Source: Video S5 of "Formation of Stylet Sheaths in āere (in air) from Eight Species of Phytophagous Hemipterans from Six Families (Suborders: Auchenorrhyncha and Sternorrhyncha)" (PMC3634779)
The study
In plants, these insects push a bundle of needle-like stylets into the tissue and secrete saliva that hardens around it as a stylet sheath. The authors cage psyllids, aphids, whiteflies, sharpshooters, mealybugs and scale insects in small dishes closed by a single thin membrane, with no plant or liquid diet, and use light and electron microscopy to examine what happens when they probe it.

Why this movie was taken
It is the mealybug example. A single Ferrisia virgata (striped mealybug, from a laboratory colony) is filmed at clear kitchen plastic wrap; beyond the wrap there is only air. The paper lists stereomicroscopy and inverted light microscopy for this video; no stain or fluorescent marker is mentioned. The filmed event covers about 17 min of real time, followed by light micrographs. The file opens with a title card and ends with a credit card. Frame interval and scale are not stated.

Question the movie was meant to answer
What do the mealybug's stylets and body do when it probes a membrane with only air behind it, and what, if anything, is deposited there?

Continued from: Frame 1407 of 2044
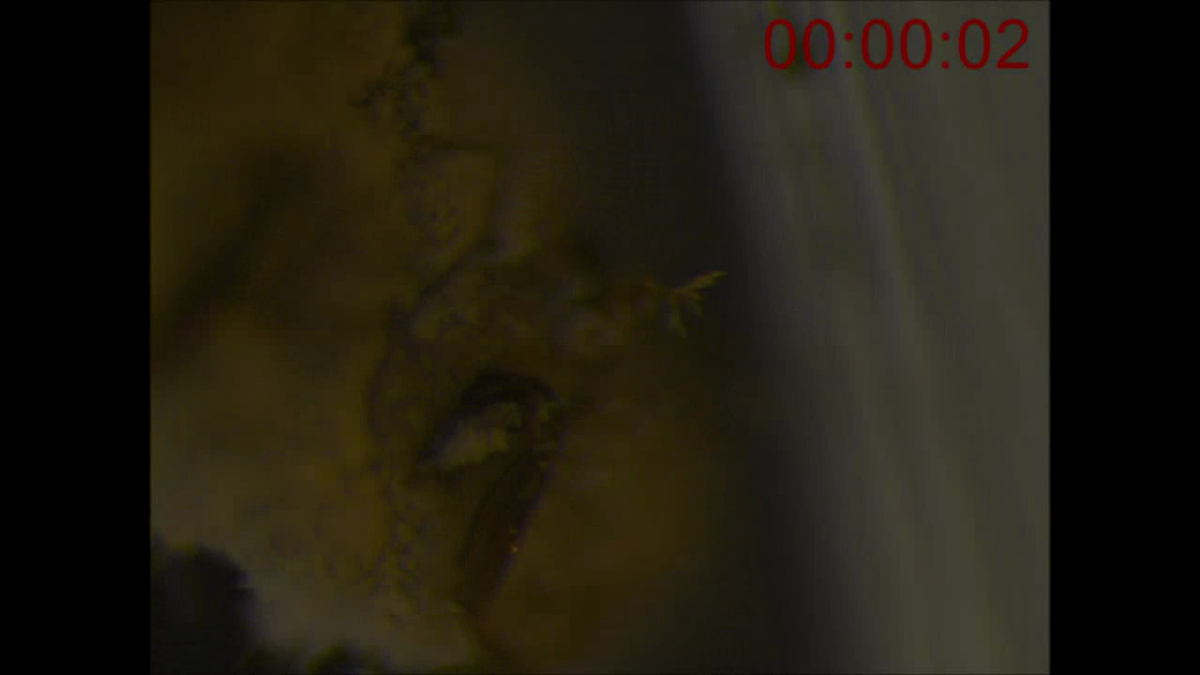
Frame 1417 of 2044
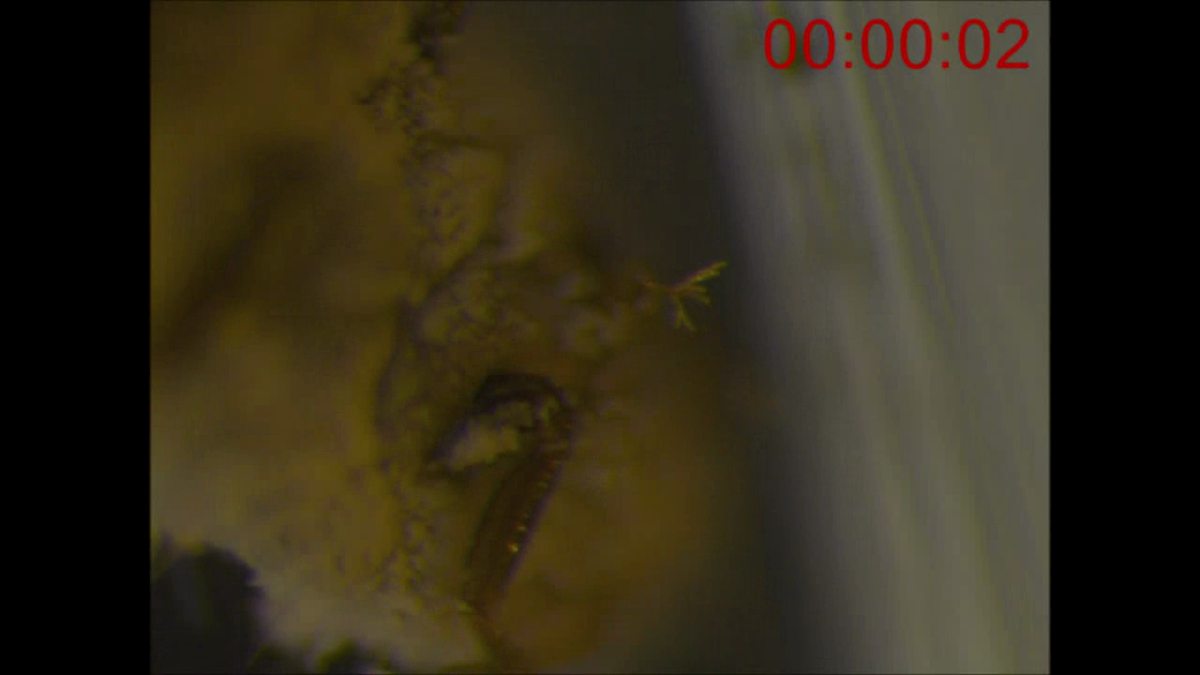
The mealybug swings its branched sheath while leaning slightly forward. Within the same clock second, the bent leg and nearby trunk slide a little toward the pale band, the base of the tuft stays in place, and all the prongs turn together about it by roughly 10 degrees. A structure that turns about its own fixed base and does not follow the leg is unlikely to be a bristled leg tip or wax fixed to the body. It moves much as the younger sheath did, so stylets are probably still inside the stalk and shifting it.

With more light, the prongs look like stiff, tapering fingers arising from a short common stalk, with no wet, rounded droplet at their ends. Saliva that had already gelled would hold such a shape, and each finger could mark one stylet path. No prong lengthens and no stylet tip shows, so this moment moves a deposit and adds nothing visible to it. The body's small shift could be probing effort or a posture adjustment.

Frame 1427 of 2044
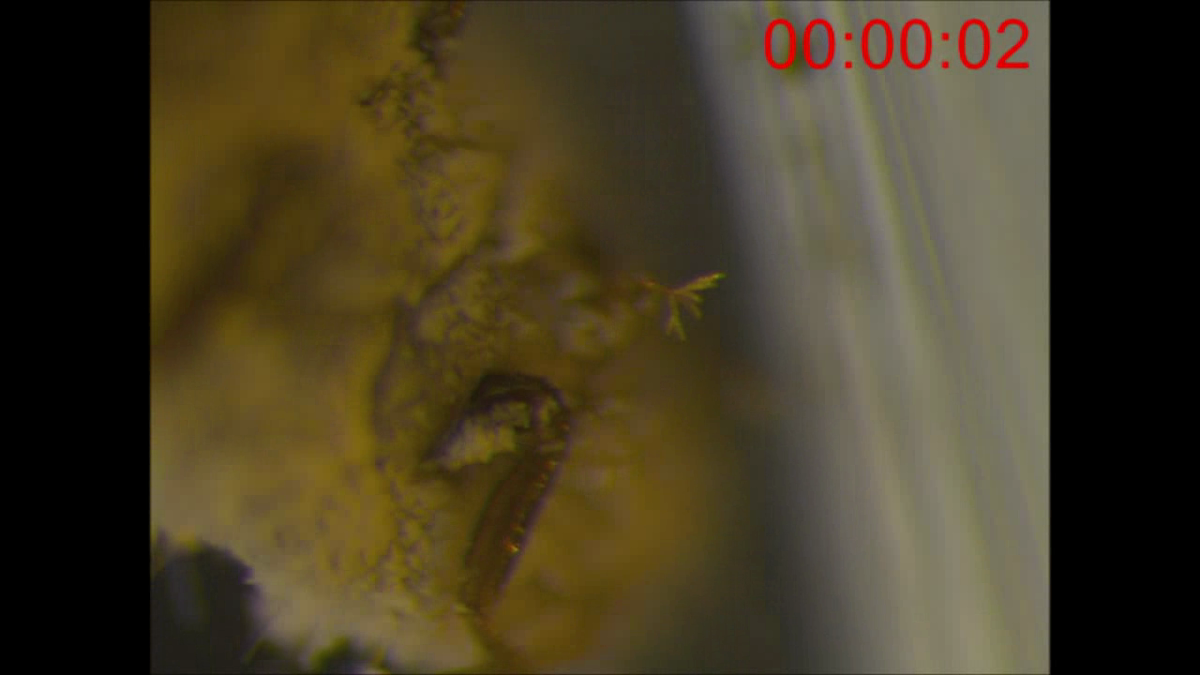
The mealybug's branched sheath swings back. Its prongs return together by about 14 degrees around the base of the short stalk, within roughly a sixth of a second, while the bent leg and the waxy surface beside it barely shift. The tuft then roughly holds its new angle for the rest of this half second. The prongs keep their lengths and nearly the same spread, as a set solid would, whereas fluid saliva should sag or merge.

Coming straight after the opposite swing, this makes a quick to-and-fro about a fixed base, like that of the younger sheath. Muscles in the head or labium pushing or turning the stylets inside the stalk would tilt the sheath this way while the body stays still. A stir of air could also move it, but would be less likely to repeat the earlier pattern. No stylet tip emerges and no prong grows, so the movement repositions an existing structure and shows no new secretion.

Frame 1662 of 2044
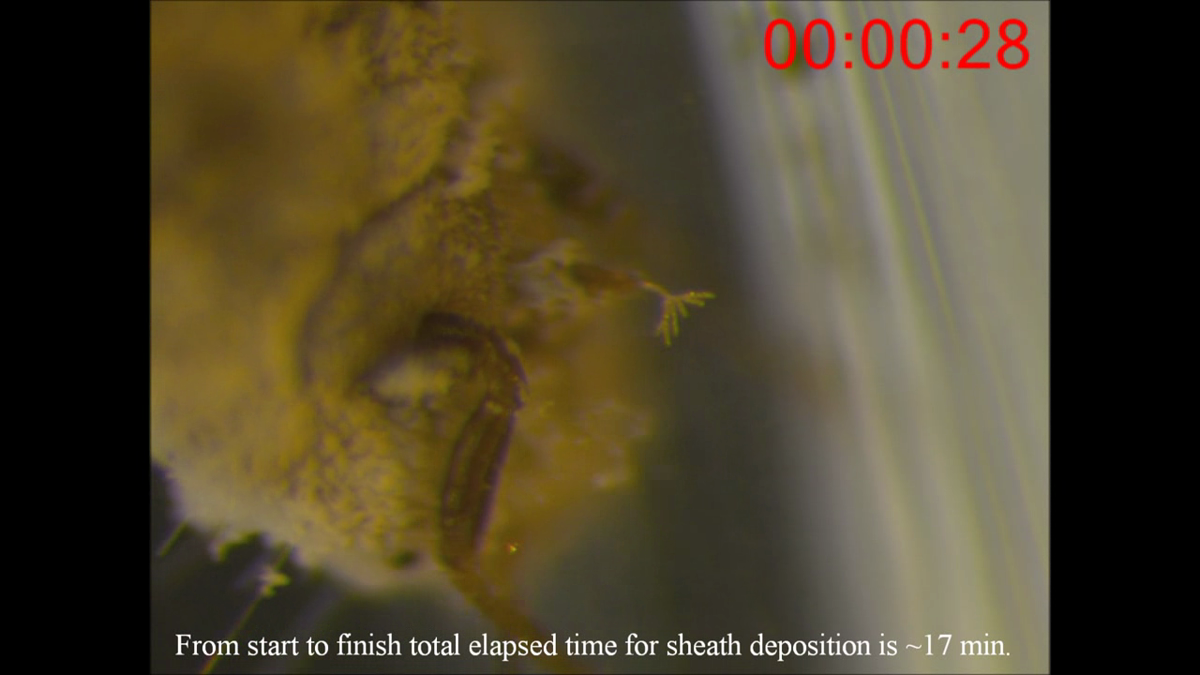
The mealybug stops working its sheath and then begins to pull its body away from it. Until 00:00:09 the prongs keep rocking together about the fixed base, over a range of about 16 degrees, so stylets are probably still inside. The film then skips to 00:00:26. The tuft now stands turned by some 15 degrees and is motionless, within half a degree, from then on. The stylets may have been drawn back far enough no longer to push it.

Over the last second or so the trunk and bent leg draw away from the pale band while the tuft does not move at all. Body wax would have travelled with the trunk, so this is a sheath standing by itself. A thin stalk joins it to a dark, tapered tip on a pale waxy lump, the labium, which has barely moved along its length, so the mouthparts are still engaged as the body behind them leans back.

The prongs look slightly beaded, which could reflect saliva released in pulses. They do not lengthen or multiply, in keeping with the caption's "fully formed"; the roughly 17 min of deposition is the authors' timing.

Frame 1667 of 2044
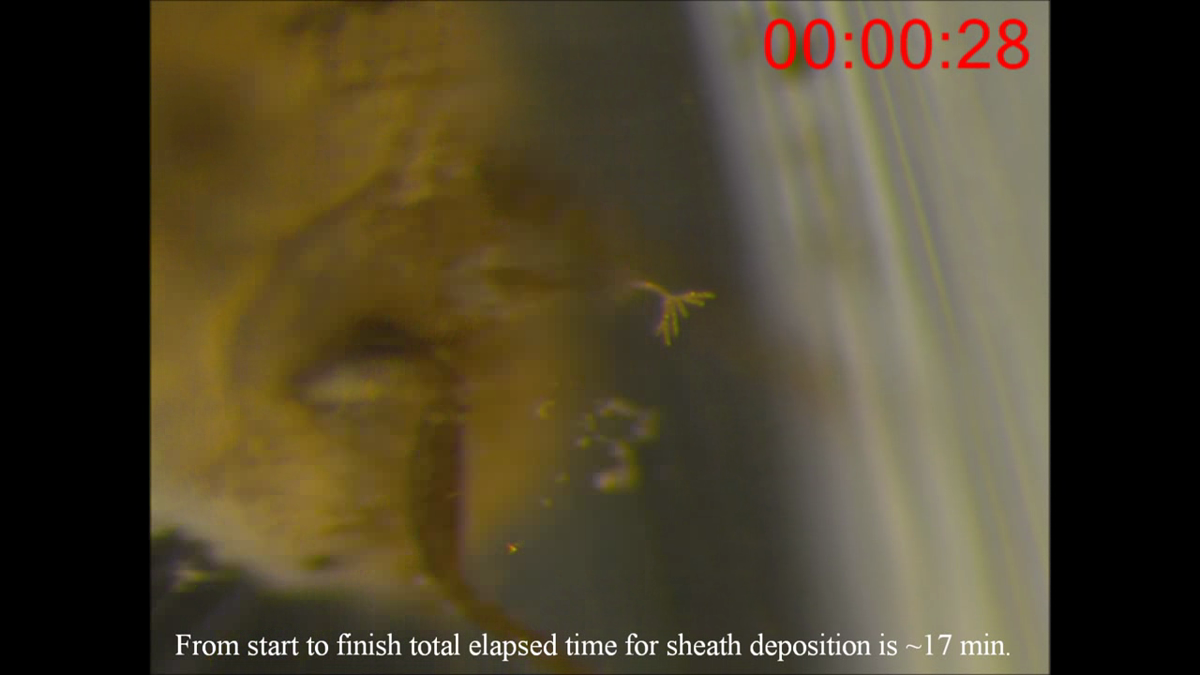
The mealybug breaks away from the wrap and leaves the branched sheath behind, as expected if it has pulled its stylets out of hardened saliva. The trunk, the bent leg and the labium jump back together at 00:00:28, the labial tip ending well clear of the stalk it had been touching. All of them blur, so the body has probably lifted away in depth too. The slow pull before this may have been the last of the stylets sliding free, with release coming once their grip was lost; the clock runs on without a gap.

The sheath keeps its place, angle and every prong. Only the lowest part of its stalk, uncovered as the labium leaves, settles into a slightly different line, which suggests that it is thin enough to flex. No stylet is visible bridging the gap, but one could be lost out of focus. The spiky clump at the body margin moves off with the insect, whereas the tuft does not. Wax flecks stay behind too, probably stuck to the wrap. Standing free exactly where the labium had been, after rocking about that point, the tuft is best read as a self-supporting salivary sheath.

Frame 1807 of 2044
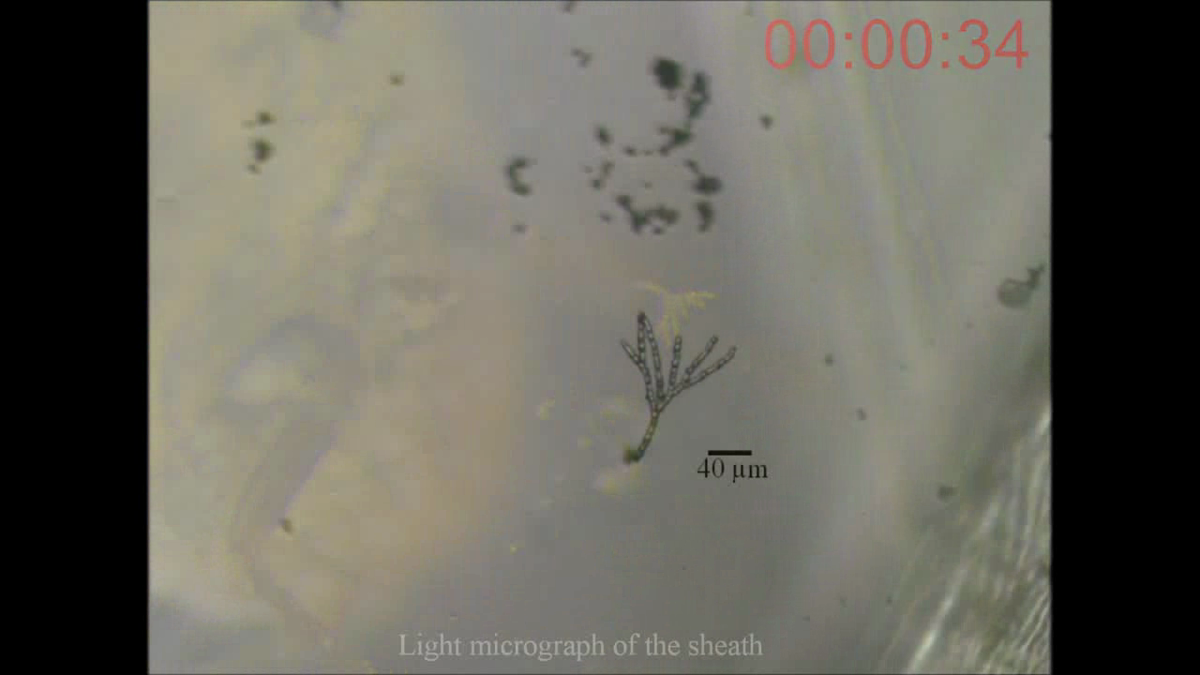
The mealybug walks or turns freely now, with no sign that its mouthparts are still held at the deposit. The trunk first moves farther from the band, then partly returns, while the bent leg swings. The sheath stays in place with its prongs unchanged for about five seconds, so it is self-standing. The labium, a short cone with a dark tip on its waxy lump, travels with the head and carries no part of the sheath. A blurred, banded limb, a leg or antenna, lies behind the tuft.

The dissolving micrograph shows a sheath about 135 µm tall, with a dark-based stalk splitting into about six beaded branches. It is almost certainly the filmed one, seen in mirror image. One branch is forked partway along, as in the tuft, and the wax flecks beside it repeat the pattern left on the wrap, including a small crescent next to a broken ring. Each branch is probably one stylet path. In aphids fed through a membrane, each bead is a single drop of gel saliva [PMC3462764], and the beads here probably arose likewise. The dark base could be the attachment to the wrap.

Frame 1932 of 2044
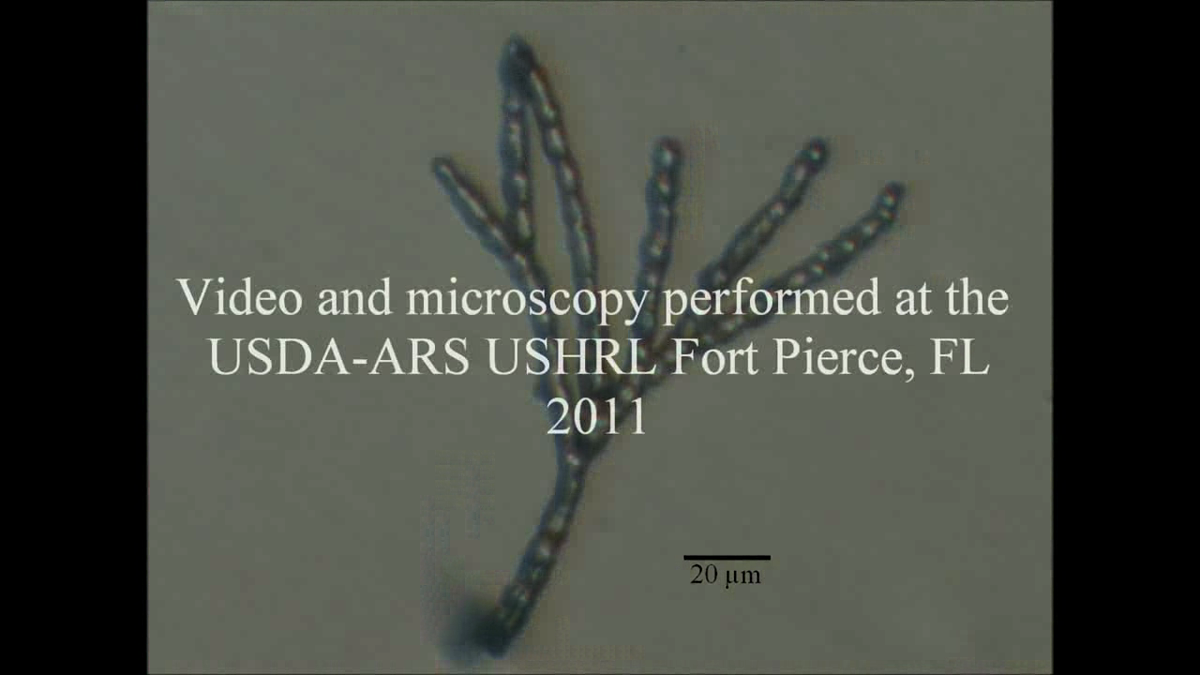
The mealybug's saliva has set into a free-standing cast of its stylet paths. The insect is gone, and two still micrographs show the same sheath keeping its shape with no plant tissue around it.

The sheath is roughly 135–140 µm long. A single stalk of about 45–50 µm divides in two. One limb forks again about 48 µm farther on; this is the forked branch seen while the insect probed. The other limb divides repeatedly, giving off one branch almost at once, then another, then a last pair. Six branches thus come from five nested forks, and only one needs a withdrawal as far as the main junction. After that the mealybug probably retracted only partway and re-aimed from inside set sheath.

Bright bead centres repeat every 6 µm or so, mostly 4–8 µm. About 60 of them over the authors' 17 min would mean one roughly every 17 seconds, far slower than the 1.6-second swing seen earlier, so a swing does not equal a bead. Two branches meet at their tips here, although they stood apart when the insect left; they either touched later or overlap in depth. The blurred, dark base probably lies at another depth, as a membrane attachment would.

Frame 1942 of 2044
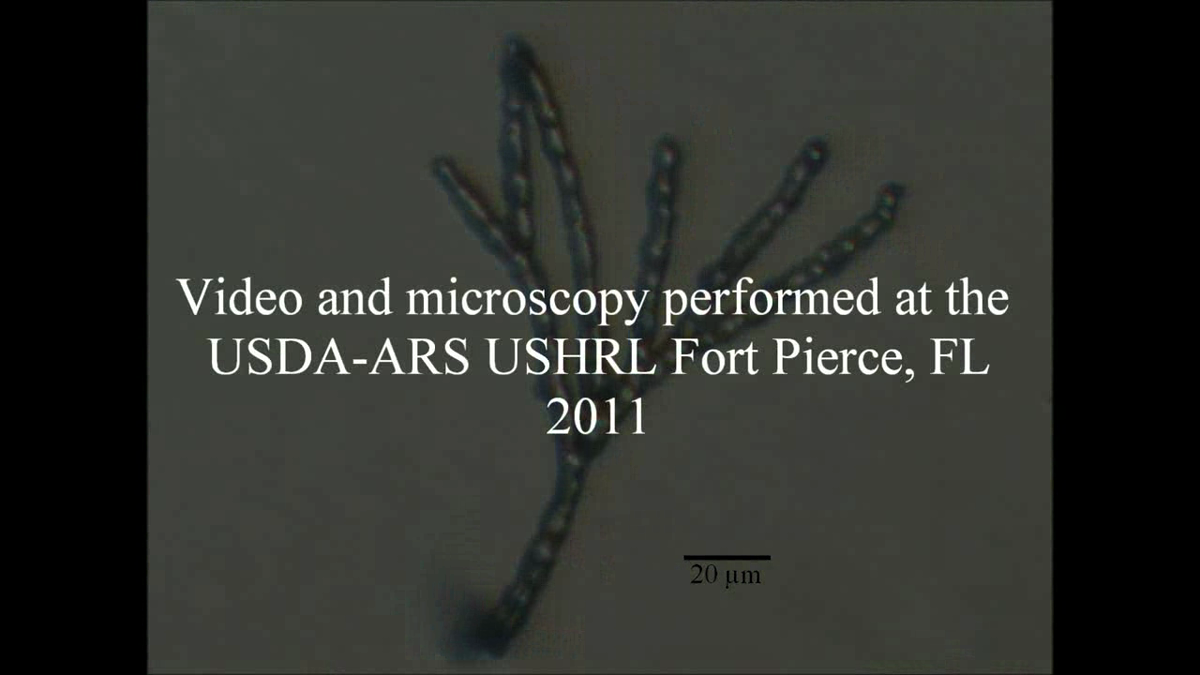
The sheath did not visibly change: this is the same still micrograph dimming beneath the closing credit, so the fading says nothing about the saliva. Stalk, beads and all five branch ends stay as they were, but a still image cannot test how long the deposit lasts.

Taken together, the movie shows the mealybug holding a stylet-like thread out in air, swinging it rhythmically, carrying a fork at its tip, then standing that forked piece aside at a new bend before the long gap. After the gap the sheath has many branches and still rocks about its base, until the insect pulls away and leaves it standing. The order is informative: the fork farthest from the wrap came first, and the main junction nearer the wrap came afterwards, as it would if the stylets retreated in steps and re-aimed. Most of the growth fell in the cuts, and no stylet tip or single bead is resolved as it forms, so the link between stylet cycles and salivary pulses remains an inference from the sheath's shape.

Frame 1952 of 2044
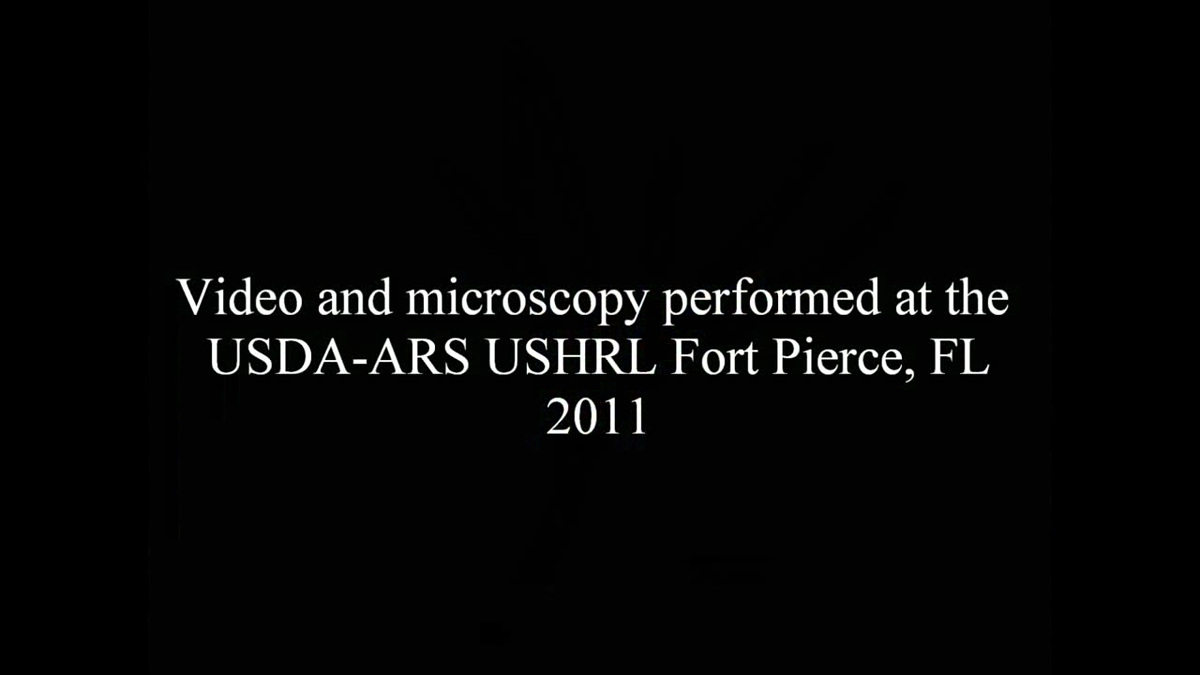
The mealybug's sheath shows no biological change here: the still micrograph finishes fading to black under the credit, and stalk and branches keep their arrangement for as long as they can be seen. Its disappearance is therefore not the sheath dissolving or collapsing.

What makes the saliva set also stays open. A sheath standing in air means the saliva needed no plant wall or sap to harden, but air still supplies oxygen and allows drying. In aphids, gel saliva forms less distinct beads when oxygen is low and loses its structure with a reducing agent, probably because its proteins cross-link by oxidation of sulfhydryl groups [PMC3462764]. Either oxidation or water loss could have contributed here. The movie shows a solid product but does not test its chemistry.

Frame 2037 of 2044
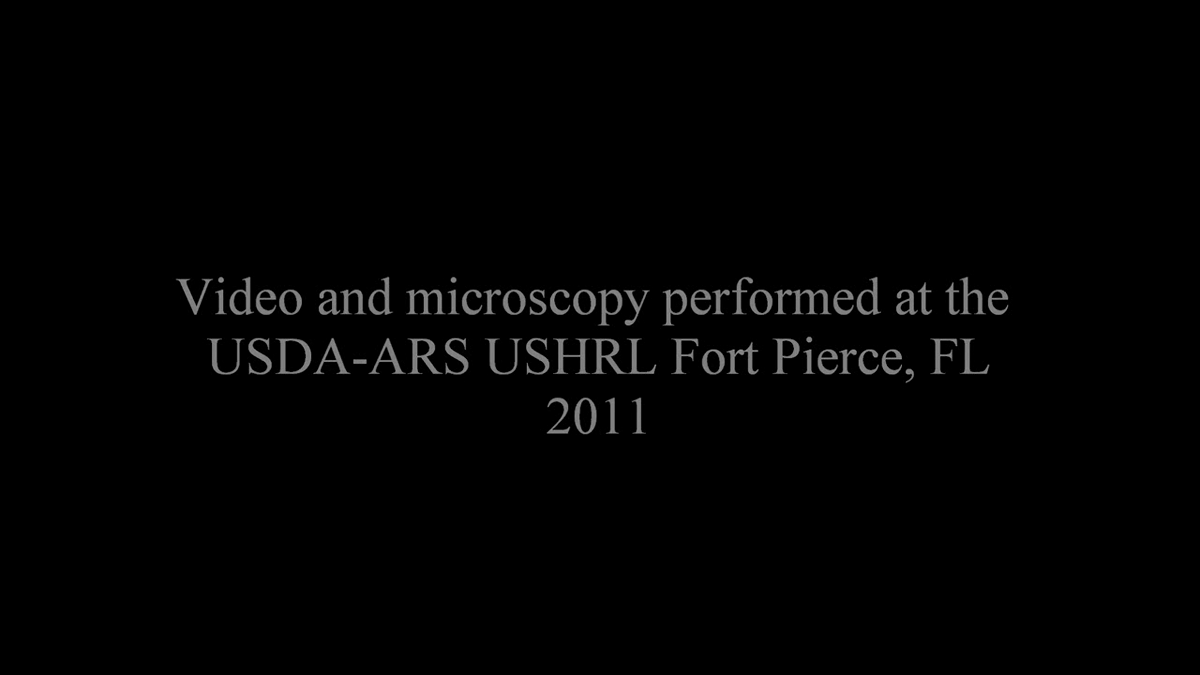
Neither the mealybug nor its sheath is in view: only the credit remains and dims, so the movie adds no biology here and the sheath's later fate is unknown.

The evidence answers the deposit half of the question fully and the stylet half in part. The mealybug left a branched solid standing in air, and the body moved away while that solid stayed put, so a salivary sheath is the best reading. The mouthparts swung the growing sheath about a nearly fixed labium, and the outer part of the first branch was probably emptied of stylets before it was pushed aside. The insect apparently began and finished this without sap to reward it, which suggests that touching the membrane can sustain probing. This is one animal, though, with no plant-fed comparison here, and the stylets were never separated from their coat. A close view of one stylet tip through a full advance and withdrawal would test whether each bead marks a salivary pulse.

